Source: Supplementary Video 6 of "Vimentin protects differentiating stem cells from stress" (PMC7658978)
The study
The authors ask what the intermediate filament protein vimentin does in mouse embryonic stem cells during differentiation and under protein-folding stress, using knockout lines, protein interaction mapping and live imaging.

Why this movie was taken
To follow vimentin alongside another part of the cytoskeleton in live, stressed cells. Cells were lentivirally infected to express EB3-GFP (green; EB3 is a microtubule-binding protein) and an RFP anti-vimentin chromobody (red to orange, labels vimentin). Arsenite (150 µM) was added before imaging began. Single panel, fluorescence, 512 by 512 pixels, 145 frames, stated as 10 min apart; no clock or scale bar is visible in the two frames seen. The exact cell type is not stated for this movie. Unsure: the frames also show a blue nucleus, which this legend does not mention. The legend of Movie 10 lists the same two markers plus H2B-IRFP (nuclear, shown in blue) and no arsenite, so the files may have been swapped and the treatment is not certain.

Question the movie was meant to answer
How do vimentin, the EB3-labelled network and the overall shape of the cell behave over time under arsenite stress?

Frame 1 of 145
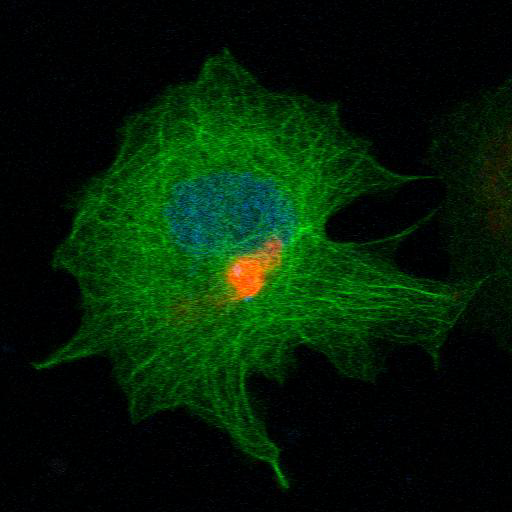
This large, flat, spread cell depends on two filament systems that work together. Microtubules are stiff, dynamic tracks. Vimentin forms tough, flexible filaments that in other cells kinesin-1 carries outward along microtubules (PMC12237251), while dynein is thought to draw them back toward the nucleus. Arsenite damages proteins by binding their thiols and by oxidative stress, and in other work vimentin cages misfolded proteins gathered near the centrosome (PMC5144149). The movie asks whether vimentin, microtubules and cell shape change together under that load. The nuclear label, probably H2B-IRFP, is missing from the legend, but a swap with Movie 10 is unlikely, because that file shows the dividing cell its own legend describes.

At the start, the microtubule array is intact and extended. EB3-GFP decorates long filaments rather than only growing-tip comets, as expected when EB3 is abundant, and these run into the tapered protrusions. The concave edges between protrusions suggest a cell anchored at discrete adhesions and under tension. Vimentin, by contrast, is concentrated in a compact mass against the nucleus, with only faint extensions into the cytoplasm. A bright microtubule focus at the nuclear edge, near but not within this mass, may be the organising centre. The mass could be a stress-induced, aggresome-like cage, but vimentin already gathered there before treatment, or clumping by the chromobody, would look the same in one frame. Intact microtubules argue against their wholesale loss as the cause.

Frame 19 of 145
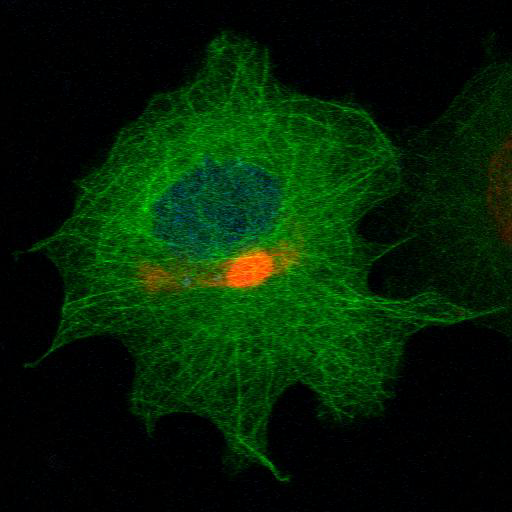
Over about three hours the cell spreads, gaining roughly a tenth in area, and remodels its edge while vimentin stays gathered beside the nucleus, so it has neither lost its microtubules nor collapsed. The broad arm toward the neighbour narrows to a thin process holding bundled microtubules, and the upper arm on that side gives way late to a rounded lobe. Probably adhesions release and re-form under actomyosin pull while microtubules grow into the new edge, though neither actin nor adhesions are labelled. From about two hours, bright microtubule bundles cross the nuclear area for about 40 minutes and then thin, so the array over the nucleus is being rearranged too.

Vimentin's main mass becomes a smoother oval, and its faint extension builds early into a band along the nuclear edge, ending in a second, weaker patch. That could be dynein-driven gathering, filament spread from the mass, or more chromobody binding. The bright microtubule focus does not persist, so it was probably a transient bundle rather than the organising centre. Active shape change over three hours does not by itself speak against the stated arsenite, since the cell in the paper's Movie 7, listed at the same dose, also stays alive and motile for hours.

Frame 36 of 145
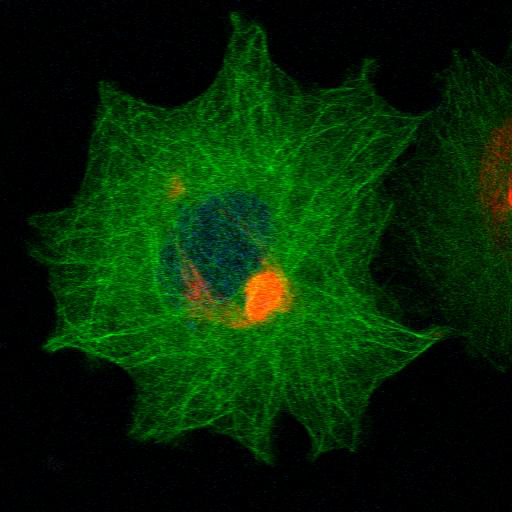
The vimentin cage and nucleus now turn and shift together, which suggests they are mechanically coupled. Over nearly three hours the long axis of the nucleus swings by roughly 30 degrees, and the dense mass swings the same way, from lying along the nuclear edge to standing more upright at its flank. Both also move in the same direction, so the distance between them hardly changes. Dynein and microtubule forces on the nucleus, or uneven actomyosin pull, could drive this; neither motor nor actin is labelled.

Vimentin also reaches further around the nucleus. About halfway through, a small patch appears at the far side, and within 20 to 30 minutes two very fine strands tie it to the cage, one from the dense core and one from the end of the fainter limb, making a loop over the nuclear area. The H2B outline stays a single oval beneath the loop, so the strands probably pass above or below the nucleus without deforming it noticeably. Outgrowth from the cage, local assembly, or filaments dragged round by the turning nucleus could each explain the loop.

Microtubules still radiate to the edge, and the rounded lobe near the neighbour is replaced by a pointed arm within the first half hour. The cell goes on spreading, by roughly another tenth in area, so a dense cage coexists with active spreading.

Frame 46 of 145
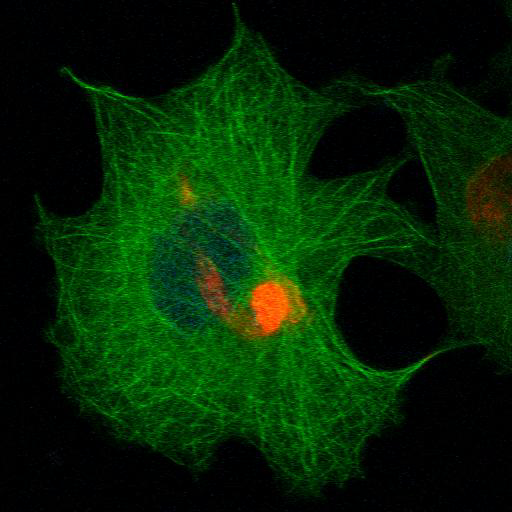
The cell runs a full cycle of retraction and re-spreading toward its neighbour in 100 minutes. That edge first pulls back into a taut arc within about half an hour. A rounded lobe then fills the gap, microtubules extend into it, and it meets the neighbour. By the end the sheet has opened into rounded gaps, leaving arms still in contact. Adhesion turnover with actin-driven protrusion and actomyosin pull would explain this, though none is labelled.

Vimentin's dense core does not follow the edge; only a looser fringe builds on its outer flank. Microtubules converge beside the core, probably near the organising centre, where dynein would hold vimentin. The two fine strands still tie the far patch to the cage.

Late in the interval the fainter vimentin limb swings inward until it lies as a streak across the nucleus, while the nucleus keeps turning the same way as before. The streak makes the nucleus look divided, but H2B fills one oval and is not dimmer beneath the vimentin, so the limb most likely passes over or under it. Rotation of the nucleus dragging an attached limb, or a pull on the limb itself, would both fit.

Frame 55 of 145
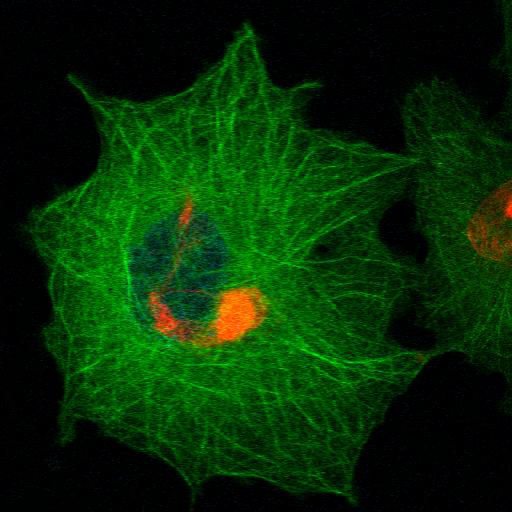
The cell rebuilds the sheet it had torn open, with microtubules advancing into it. Over 90 minutes the upper bridge to the neighbour is lost and a gap opens along much of that side, while the lower process largely persists. Broad protrusion then restores contact and nearly fills the gaps. Actin-driven spreading probably leads, with microtubules stabilising the new edge. They now fan from beside the vimentin core rather than from within it, consistent with an organising centre next to the cage.

Vimentin rearranges in one quick step. The limb first lies close against the core across the nucleus; then, within about 20 minutes midway through, it swings back out into a hook around the nuclear end. One fine strand still runs from the hook over the nucleus to the far patch, while the strand from the core slides down to span the hook's mouth. The same strands are seen before and after the swing, which supports one continuous, deformable network. By the end a small vimentin speck is visible near the tip of the lower process.

Core and nucleus both shift away from the re-spreading edge, by more than any movement of the whole field, supporting mechanical coupling. The neighbour also shows a compact vimentin focus, so gathering is not unique to this cell.

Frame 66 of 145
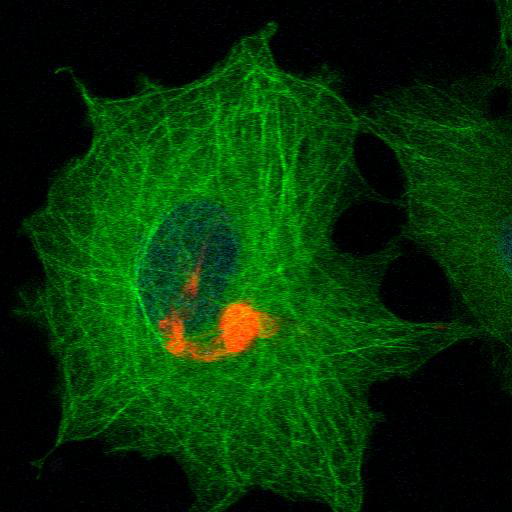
The cell now draws its far vimentin patch back along the nucleus toward the cage. The patch sits at the far nuclear pole for the first 40 minutes, shifts abruptly to mid-nucleus over the next 20, then creeps closer, moving more than the nucleus does. The strand trailing toward the cage supports one connected network, so dynein pulling or recoil of a stretched bundle is likely. The nuclear axis turns little here, so rotation alone is a weak explanation. The hook's far end meanwhile thickens into a lumpy knot. The nucleus remains one oval with the strand lying across it.

The neighbour-facing sheet tears again early, partly refills, and ends as rounded gaps spanned by thin bridges, probably through renewed contraction and adhesion turnover. The microtubule fan beside the core loosens after the tear, and many microtubules there now run alongside the retracted edge. The cage rounds up and points a short tail toward the surviving lower process, where the small vimentin speck persists. Despite the tearing, the cell's overall area still grows slightly. Microtubule loss still cannot explain the gathering.

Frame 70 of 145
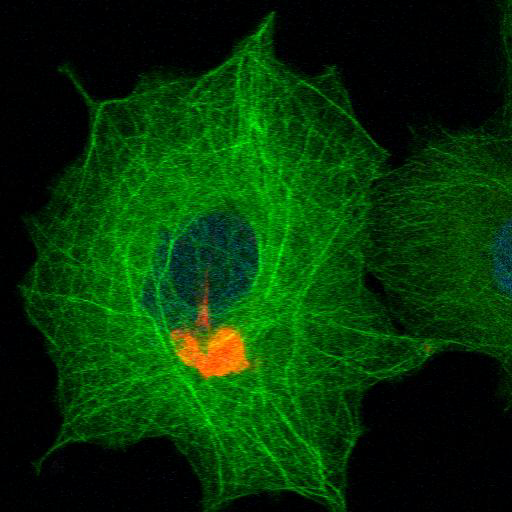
The cell gathers its vimentin into one compact cage. The hook under the nucleus shortens over the 40 minutes, fastest in the last 10 to 20, until its arms meet in a notched mass. The core's outer fringe is absorbed, and the patch and strand over the nucleus slide toward the notch as a thin spike. This stepwise convergence fits one connected network reeled in, probably by dynein, though elastic recoil or nuclear rotation could contribute: the nucleus turns by about 20 degrees over the same last 20 minutes.

Over the interval the nucleus shifts toward the neighbour while the core moves further the other way, so their coupling is looser than I suggested. Microtubule bundles come to lie across the flank of the nucleus away from the neighbour. They make that side look like a separate lobe, but the H2B outline continues smoothly past them, so they most likely cross over or under the nucleus rather than cleave it.

The neighbour-facing edge first tears into one large gap, then the two cells close it within about 30 minutes, with microtubules filling the new sheet. Compaction thus coincides with spreading, not cell collapse.

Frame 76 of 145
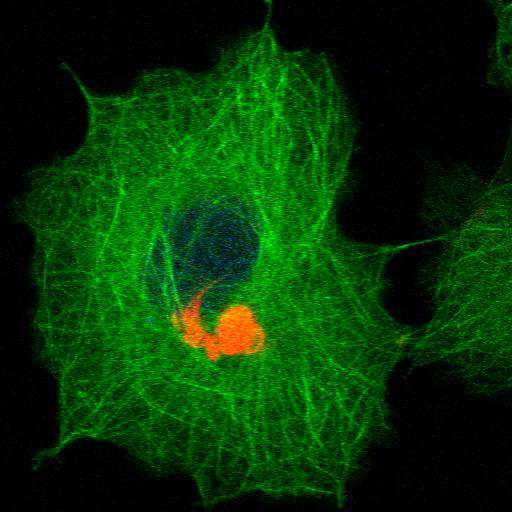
The vimentin cage partly reopens, so the gathering I described as reeling in was reversible rather than a steady one-way collapse. Over the hour the notch widens gradually: the neighbour-facing lobe rounds up and shifts toward the nucleus, while the other arm thins into a looped strand, the two still joined by a narrow neck. The spike over the nucleus bends into an arc toward the neighbour, its base staying with the thin arm. One flexible network being sheared by nuclear movement, or pulled by motors along microtubules, would fit.

Within the first 20 to 30 minutes, a bright microtubule bundle briefly lies across the far end of the nucleus, which looks flattened there. The H2B outline shows at most a shallow, short-lived irregularity at this place, so pressing by the bundle is possible but unproven. Another bundle over the flank away from the neighbour crosses an unbroken nucleus.

The neighbour-facing sheet retracts from its upper side first, then perforates until two thin bridges remain, the lower still carrying the vimentin speck, about one nuclear length from the cage. Microtubules stay abundant, so retraction probably reflects contraction and adhesion release.

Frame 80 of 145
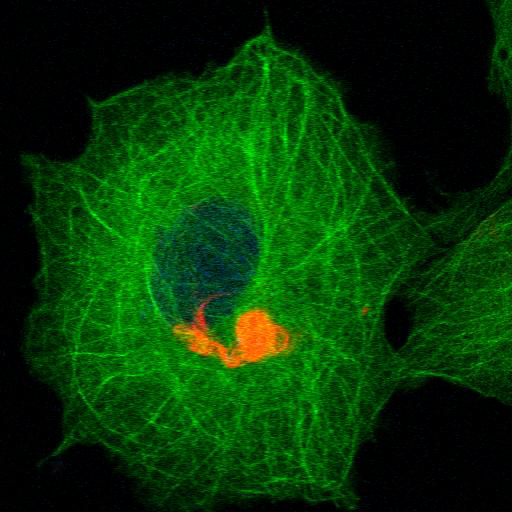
The cell repairs its torn contact in stops and starts, and its vimentin cage keeps loosening. Within the first 10 minutes the neighbour-facing sheet almost closes the gaps. It then retracts to reopen one around 30 minutes, and by 40 minutes has rebuilt a broad upper contact containing microtubules. The concave edge above fills more steadily. Actin protrusion working against contraction would explain this.

The vimentin speck moves inward, most clearly as the edge pulls back, and stays inside when the sheet re-advances. Its distance from the cage falls from about a full nuclear length to about half of one in these 40 minutes, partly because the cage also shifts toward it. It was probably carried by retrograde flow or dynein rather than anchored to the neighbour contact.

In the cage, the notch widens, the main lobe puts out a looped fringe, and the spike over the nucleus bends into a shorter arc. This suggests a flexible network rather than a solid aggregate.

As the microtubule bundle over the nuclear flank fades, the nucleus stops looking divided, while its H2B outline remains the oval it was before. Other microtubules cross it at 30 minutes without notching it. The apparent lobe was therefore probably the bundle's shadow-like overlap, not an indentation.

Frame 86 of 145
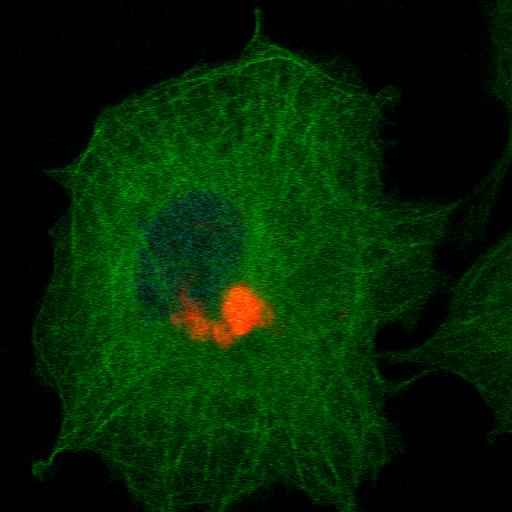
The cell tears and rebuilds its neighbour contact again, while nucleus and vimentin cage move together away from that side. The upper contact thins over 20 minutes and is pulled into a concave edge by 30, with microtubules bent along it. A pointed arm then re-spreads toward the neighbour, leaving thin lower bridges. Contraction followed by actin-driven protrusion remains the likely cause, though neither is labelled.

The cage stops loosening: its thin neck shortens and thickens from about 40 minutes, and the spike over the nucleus shrinks. Its dense lobe hardly changes, so mainly the flexible outer strands are rearranging. A very faint vimentin patch also lies over the far part of the nucleus, with no strand visibly joining it to the cage. The vimentin speck now mostly rides with the cell body, staying about half a nuclear length from the cage even as the edge re-advances beyond it.

On the flank away from the neighbour, a microtubule bundle brightens again across the nucleus and then blurs. The H2B outline shows no new lobe there, so the bundle is probably passing over or under the nucleus. The fainter, blurrier microtubules at the end probably reflect focus, not depolymerisation.

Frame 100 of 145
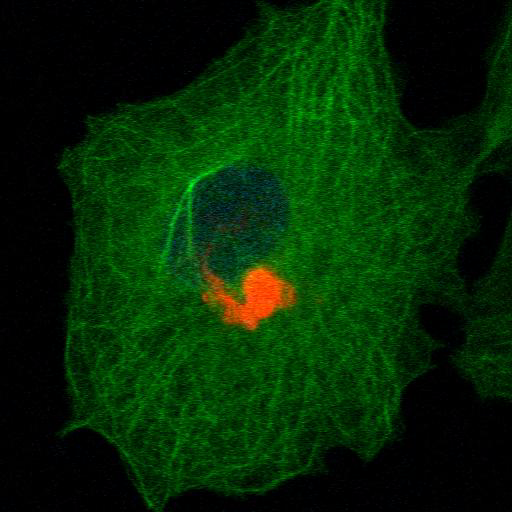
The cell polarises, extending a broad new arm beyond the nucleus from the cage while its far flank draws in. The arm widens from about 70 minutes as microtubules align along it, and contact with the neighbour also broadens, leaving small gaps. Actin protrusion probably drives both, with microtubules stabilising the arm.

The nucleus shifts toward the arm and neighbour, and the cage follows less far. The cage first tightens; then its thin limb lengthens along the nucleus, mainly in the last 50 minutes, as if a flexible vimentin tether were being stretched, though motor transport could also extend it. The faint vimentin patch drifts from the far part of the nucleus to its middle. The vimentin speck and the cage also converge: after holding at about half a nuclear length, their separation falls to less than a fifth in the last 80 minutes, at least as much because the cage advances as because the speck moves in.

A microtubule bundle hugs the nuclear flank at 20 minutes, then lies across it, forks, and bends sharply over the nuclear shoulder. The flank looks like a side lobe beyond the bundle, yet H2B forms one smooth oval, equally bright beneath the bundle, so overlap explains this better than indentation. Sharp filaments return within 20 minutes, supporting the earlier focus explanation.

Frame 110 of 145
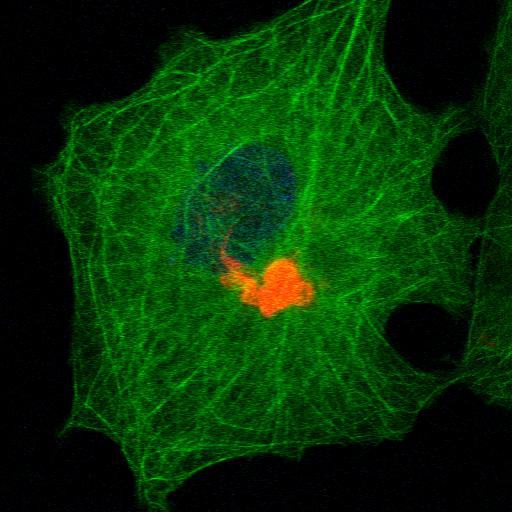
The cell reorganises its microtubules into a more clearly radial array beside the vimentin cage, while the cage takes in the last of the travelling vimentin. The speck that once lay near the neighbour contact is now at the cage's outer margin and, by the end, is barely separate from it. Vimentin from the periphery has thus reached the central mass over several hours, as expected for transport or flow toward the cell centre, although in this last stretch the cage's own shift toward the neighbour helps close the gap.

From about 70 minutes, a bundle strengthens along the neighbour-facing nuclear flank into the new arm, and other filaments fan toward the contact. This fits an organising centre near the cage, with microtubules stabilised or bundled as the arm matures, though sharper focus could account for some of the brightening. The bundle over the far nuclear flank weakens early, and the H2B oval beneath it does not change shape noticeably. The dense vimentin lobe keeps its shape. Its thin limb stops lengthening and draws in, ending in a fine curved thread over the nucleus, so the stretched tether I suggested has probably slackened or recoiled.

At the contact, one gap enlarges, narrows and then reopens, ending rounded between two arms. Contraction and protrusion evidently still alternate, without cell collapse.

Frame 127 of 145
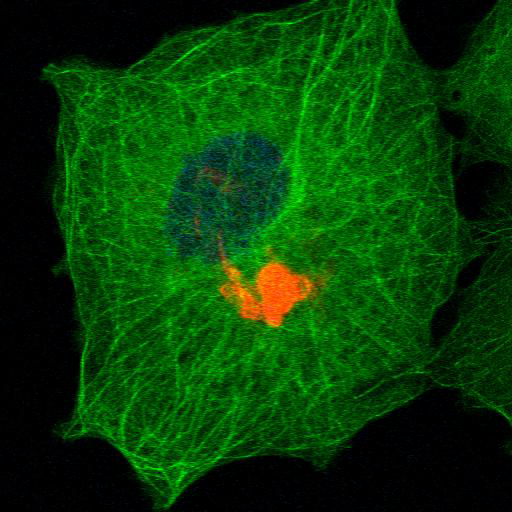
The cell spreads a broad, convex edge toward its neighbour, while the vimentin cage begins to part from the nucleus. Both large gaps shrink within about an hour. The upper one reopens near 110 minutes, then within half an hour the edge advances again, leaving only narrow slits and small gaps. Actin-driven protrusion probably outpaces contraction. Microtubules first spread into the new edge, and by the end some run along it, perhaps bending as growth meets the boundary.

The dense vimentin lobe touches the nuclear edge at first; by the end a narrow gap, about a tenth of a nuclear length, separates them, with microtubules and a short vimentin spur in it. The limb still reaches the nucleus. Growth of microtubules around an organising centre there could push the two apart, or the nucleus may be pulled away; neither force is reported. The small loop on the lobe's neighbour-facing flank persists where the speck arrived, and faint wisps collect beyond it, most clearly from 90 minutes. Limited outward transport or assembly could explain these, though focus may help reveal them. The limb folds closer to the lobe late on, making a sharper notch, and the patch over the nucleus resolves into a curved strand.

The far-flank microtubule bundle is gone within 30 minutes, and the nucleus no longer looks divided. The neighbour-side bundle later curves around the nucleus without an obvious cleft.

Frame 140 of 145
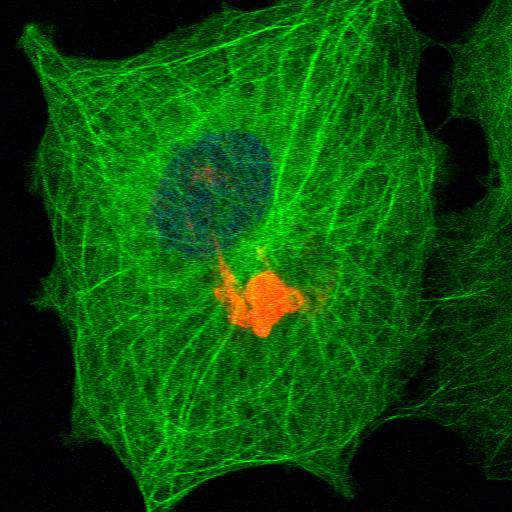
The cell's broad edge toward its neighbour proves temporary, while its nucleus and vimentin cage draw further apart. After nearly closing the gaps within 20 minutes, the edge reopens and flattens, and by about 110 minutes a long gap spanned by thin threads separates the cells. By the end, lower contact is rebuilt, perhaps partly by the neighbour advancing. Meanwhile the cell draws out a pointed corner on the far side and, from about 90 minutes, a second point on its lower margin, with concave edges between. This suggests tension redistributed among discrete adhesions, though none is labelled. Overall cell area nevertheless rises again.

Nucleus and vimentin cage shift together away from the retreating edge, but the gap between them widens to nearly a fifth of a nuclear length, so the coupling allows slip. A short vimentin spur persists in that gap, where microtubules converge, probably near the organising centre; microtubules packed between cage and nucleus could be spacing them. The limb stretches across to the nucleus as a thinner strand. The dense lobe, its loop and the outer wisps barely change otherwise, so the outward spread I suggested has not progressed. Microtubules look sharper and brighter from about 90 minutes, through bundling or focus. Some cross the nucleus, which stays an unbroken oval.

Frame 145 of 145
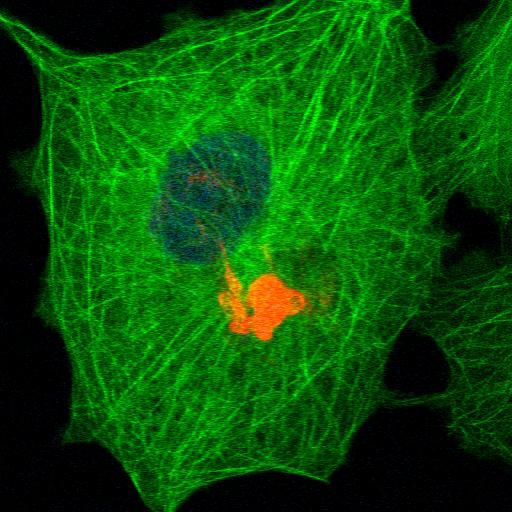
The cell swaps its points of contact with the neighbour while its vimentin cage stays nearly still. Within 20 minutes a lobe crosses the upper gap and meets the neighbour, and microtubules soon run through the joined region. The lower contact splits over the same period and by 40 minutes is lost, mainly as the neighbour's edge withdraws; a new neighbour protrusion and a thin bridge then partly restore it. The contact is thus remodelled from both sides, probably by actin-driven protrusion, contraction and adhesion turnover. The far corner also draws out into a long process by 30 minutes, with microtubules along its edges.

The dense vimentin lobe, its loop and spur persist, and the gap between lobe and nucleus, filled with microtubules, remains open. Openings in the limb become clearer, consistent with a flexible network, although focus may contribute. Across the 24-hour movie, vimentin stays largely gathered despite intact microtubules and continual shape change, and the cell does not divide. Its gathering cannot be assigned to arsenite: there are no pre-treatment images, and in the paper's Movie 10, with no arsenite listed, a cell carrying the same markers also starts with a compact vimentin focus beside its nucleus.

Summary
The cell pairs a dynamic microtubule array with a compact vimentin network beside the nucleus, and the two behave differently for 24 hours. Microtubules stay abundant throughout and repeatedly enter new protrusions. The cell edge tears and rebuilds its contact with the neighbour over tens of minutes, probably through actin-driven protrusion, contraction and adhesion turnover, none of them labelled. Beneath these cycles the cell spreads: its area grows by about half in the first 11 h, holds for roughly 9 h, and rises again to at least 1.7 times the starting value.

Vimentin is already gathered at the start. From about 5 h fine strands loop over the nucleus to a far patch; this network converges into a notched mass by about 11.5 h, partly reopens by 12.5 h, and then keeps a dense lobe with a flexible limb. The dense lobe nearly doubles in projected area, roughly in step with the cell, although chromobody level and focus could contribute. Nucleus and cage turn together early on, but after about 18 h the lobe parts from the nuclear edge and microtubules fill the gap, so their coupling is loose. Dynein pulling, elastic recoil or nuclear rotation could drive these changes. The nucleus remains one smooth oval and the cell does not divide.

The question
The movie answers the descriptive question partly, and the arsenite question not at all. Vimentin remains a compact but changeable juxtanuclear mass (frames 1, 55, 70, 76 and 145), while EB3-labelled microtubules remain extended and become more clearly radial near the cage by frame 110. The cell changes shape continually and spreads without rounding up or dying (frames 46, 55, 86, 127 and 145). Loss of microtubules therefore does not explain the gathering. In other cells, forced clustering of vimentin likewise had little immediate effect on microtubules or spreading (PMC12237251). Arsenite's role stays open. A swap with Movie 10 is unlikely, because that file shows the division its legend describes. But vimentin is gathered in frame 1, no pre-treatment cell is shown, and the Movie 10 cell, with no arsenite listed, has a compact vimentin focus too, whereas most cells in Movie 1, also without arsenite listed, have it spread out. One main cell limits generality, and chromobody clumping remains possible.

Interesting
First, a vimentin speck near the neighbour contact moves inward as the edge retracts (frames 76 to 80), stays inside when the edge re-advances, and reaches the cage margin by about frame 110. Over nearly 6 h its distance from the cage falls from about one nuclear length to less than a tenth, partly because the cage moves toward it. Retrograde flow or dynein could carry it. I am confident of the path but not of the cause, from one speck; faster imaging with actin labelled and each mechanism inhibited would help.

Second, vimentin over the nucleus converges on the cage and then partly reopens (frames 55 to 76), suggesting one deformable network rather than a solid aggregate. I am fairly confident of the shape change, but not of its cause. Photobleaching, dynein inhibition and endogenously tagged vimentin would separate exchange, transport and chromobody artefact.

Third, vimentin and microtubule bundles crossing the nucleus make it look lobed (frames 46, 70, 76 and 100), but the H2B outline stays a single oval and H2B is about as bright beneath them. They probably pass above or below it. A shallow dent on the upper or lower surface would be missed; three-dimensional imaging with a lamin marker would settle it.

